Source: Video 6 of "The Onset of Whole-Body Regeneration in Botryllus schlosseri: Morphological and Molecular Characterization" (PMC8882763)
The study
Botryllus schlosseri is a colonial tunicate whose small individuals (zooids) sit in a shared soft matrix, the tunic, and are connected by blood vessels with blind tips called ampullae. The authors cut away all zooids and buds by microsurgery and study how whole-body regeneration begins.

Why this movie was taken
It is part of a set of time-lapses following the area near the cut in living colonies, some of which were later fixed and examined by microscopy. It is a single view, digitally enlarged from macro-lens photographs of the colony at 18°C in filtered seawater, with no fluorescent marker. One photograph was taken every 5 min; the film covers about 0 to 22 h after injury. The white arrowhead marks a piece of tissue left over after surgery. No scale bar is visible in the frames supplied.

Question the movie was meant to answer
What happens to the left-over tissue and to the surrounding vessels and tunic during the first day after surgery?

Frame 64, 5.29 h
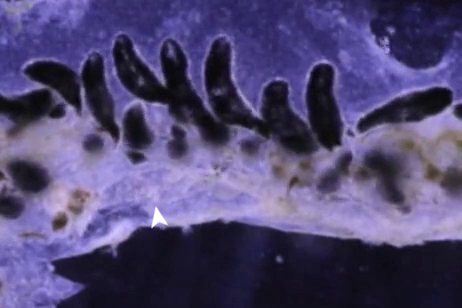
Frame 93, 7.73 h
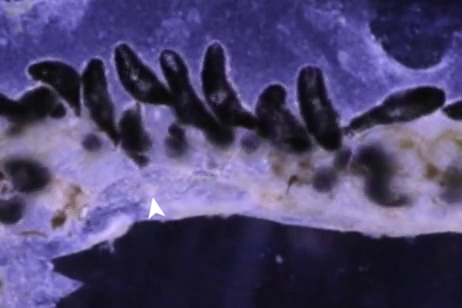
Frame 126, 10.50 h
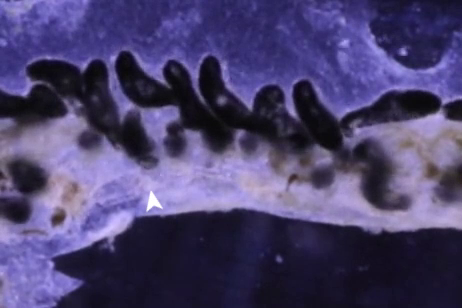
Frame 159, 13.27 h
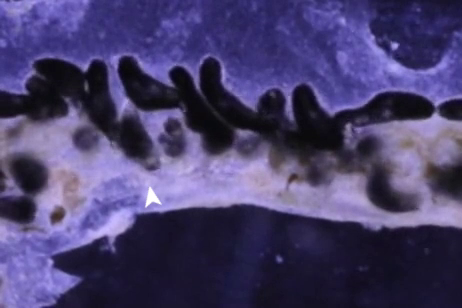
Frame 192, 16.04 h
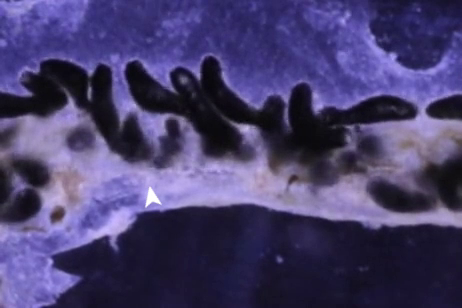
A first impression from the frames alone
The curved deep vessel may come from a temporary join between two vessels, so its later 'split' may be a separation of the original partners. Seen: until about 3.1 h a vertical deep vessel and a rounded neighbour are distinct. Between about 3.7 and 5.3 h they become one forked, then curved, dark profile. From about 12.5 to 14.5 h the continuity is lost. The rounded upper piece left behind lies close to where the original neighbour was, allowing for slight upward drift, while the other piece turns from near-vertical to near-horizontal and moves away. My notes treated this as one vessel pinching in two. Inference: two vessels may have joined and parted again, or one swung across another at a different depth. If real, the junction is reversible and lasts about 9 h. The blurred focus leaves overlap fully open.

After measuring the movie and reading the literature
Two deep vessels meet, then part again
At one place in one film of a wounded sea-squirt colony, what looked like a vessel pinching in two is better read as two neighbouring vessels that merged in the image and later came apart, but the film cannot show whether their channels ever joined.

The decisive test is missing: with no depth series, wall label or dye, this film cannot show whether two vessels joined. What follows concerns one vessel pair in one movie.

After all zooids are cut away, the vessels and blind ampullae of a Botryllus colony rearrange. At the right of Movie S6 a deep vertical vessel and a rounded neighbour start apart, look like one curved body for some hours, and end apart. A first reading called this one vessel splitting. The question was whether the two pieces are the two original vessels.

They more likely are. The brightness barrier between them falls from 58 grey levels to 9 by 3.6 h, is 0-1 in 6 of 34 sampled frames (5.6-8.1 h), and climbs to 36 by 13.2 h and 89 by 16.7 h. The neighbour's dark band is unbroken in a kymograph, and forward and backward tracks nearly coincide. The vertical vessel's own upper arm faded in place to the right. The lower vessel swung left, then retracted its top and lay flat.

Several results count against certainty. Trackers started on the lower vessel were captured by the neighbour in both directions, so track agreement is not independent proof. Darkness in the upper-left area rose from about 430 to 700. The neighbour ended 18 px higher while a nearby landmark moved about 2 px, so it moved rather than drifted.

Movie S9 gives one in-focus comparison, chosen by eye: two ampullae press into a chevron and come cleanly apart. Contact can therefore look like joining. But S9 keeps a crease, and at matched blur 0 of 25 sampled frames lost it. Plain contact is not enough for S6; overlap in depth, or a temporary junction, is needed. Edge sharpness did not decide between them, and a one-frame paling proved useless.

Figure 2, which shows this movie, was opened and marks only left-over tissue; the text notes vascular remodelling in general. The nearest opened paper, PMC8675491, reports regression, re-extension and rearrangement of vessels after the same surgery. PMC4173039 reports fusion of regenerating stumps. Only the timing of this pair is left as new.

My judgement: contact or overlap of two separate vessels is the best explanation, about 0.6. A looping vessel (0.15), a temporary junction (about 0.15 in any form) and true pinching (0.08) remain open. Dye injection with depth sections through 3-16 h would decide. As it stands this is ordinary rearrangement, and a caution for this movie against reading joins and splits from blurred, flat images.

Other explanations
1. Temporary anastomosis (shared lumen) that later parted: about 0.15. For: complete continuity for about 2.5 h, which S9 contact does not reproduce at matched blur, and the old upper arm fades as the neck darkens. Against: brightness flicker only weakly correlated during the merge (r=0.33, f66-105; the 0.74 at f105-150 contains the f119 veil), a weak test. No wall, flow or dye evidence either way.
2. One looping vessel throughout, with its deep link moving in and out of view: about 0.15. For: blur, and both pieces must be fed from somewhere out of view. Against: bright gap of 44-71 in the first 2.6 h and 89 at f200. Cannot be excluded.
3. One vessel pinching in two, upper piece derived from the vertical vessel: about 0.08. For: merge-time identity rests on position only, and the upper-left darkness gain could be material from the vertical vessel. Against: the neighbour's band is unbroken and the vessel's own top fades to the right.
4. Pure artefact (splice, drift, focus jump): about 0.02. Changes run over tens of frames while local landmarks stay nearly still.

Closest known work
Nearest opened: PMC8675491 (passages). B. schlosseri after zooid removal, time-lapse; vessels undergo global regression, then re-extension and rearrangement. Same setting and process; no vessel pair followed through joining and parting in the passages read. What is left as new is only this one pair's timed contact and parting.
PMC8882763 (source, opened): same movie; remodelling and bud-vessel fusion, not this pair.
PMC4173039 (passages): regenerating marginal vessel stumps 'came into contact and fused' with radial stumps. Vessel fusion in this species is known; reversal is not described there.
PMC7477574 (passages): Botrylloides vessels remodel in the first 24 h, then condense; different species.
PMC4401640 (search listing only): vertebrate vessel regression as 'anastomosis in reverse'; different system.
Six searches showed no report of reversible vessel junctions in botryllids; not exhaustive.

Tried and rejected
- Single-frame paling of the upper profile at f119 as proof of separate lumens: rejected; it spans unrelated profiles. The S9 f232 paling was not used either.
- Flicker correlation between head and body: too weak and glitch-prone.
- Colour and edge sharpness as depth cues: not decisive.
- Darkest-point tracking of the lower vessel: failed, captured by the head's basin in both directions; its identity rests on kymographs and images.
- Integrated darkness as a conserved tag: upper-left rose and the total was not constant (2347 to 1546 to 1969), so it does not identify the partners.
- Plain contact plus blur as the full explanation: failed at matched blur.

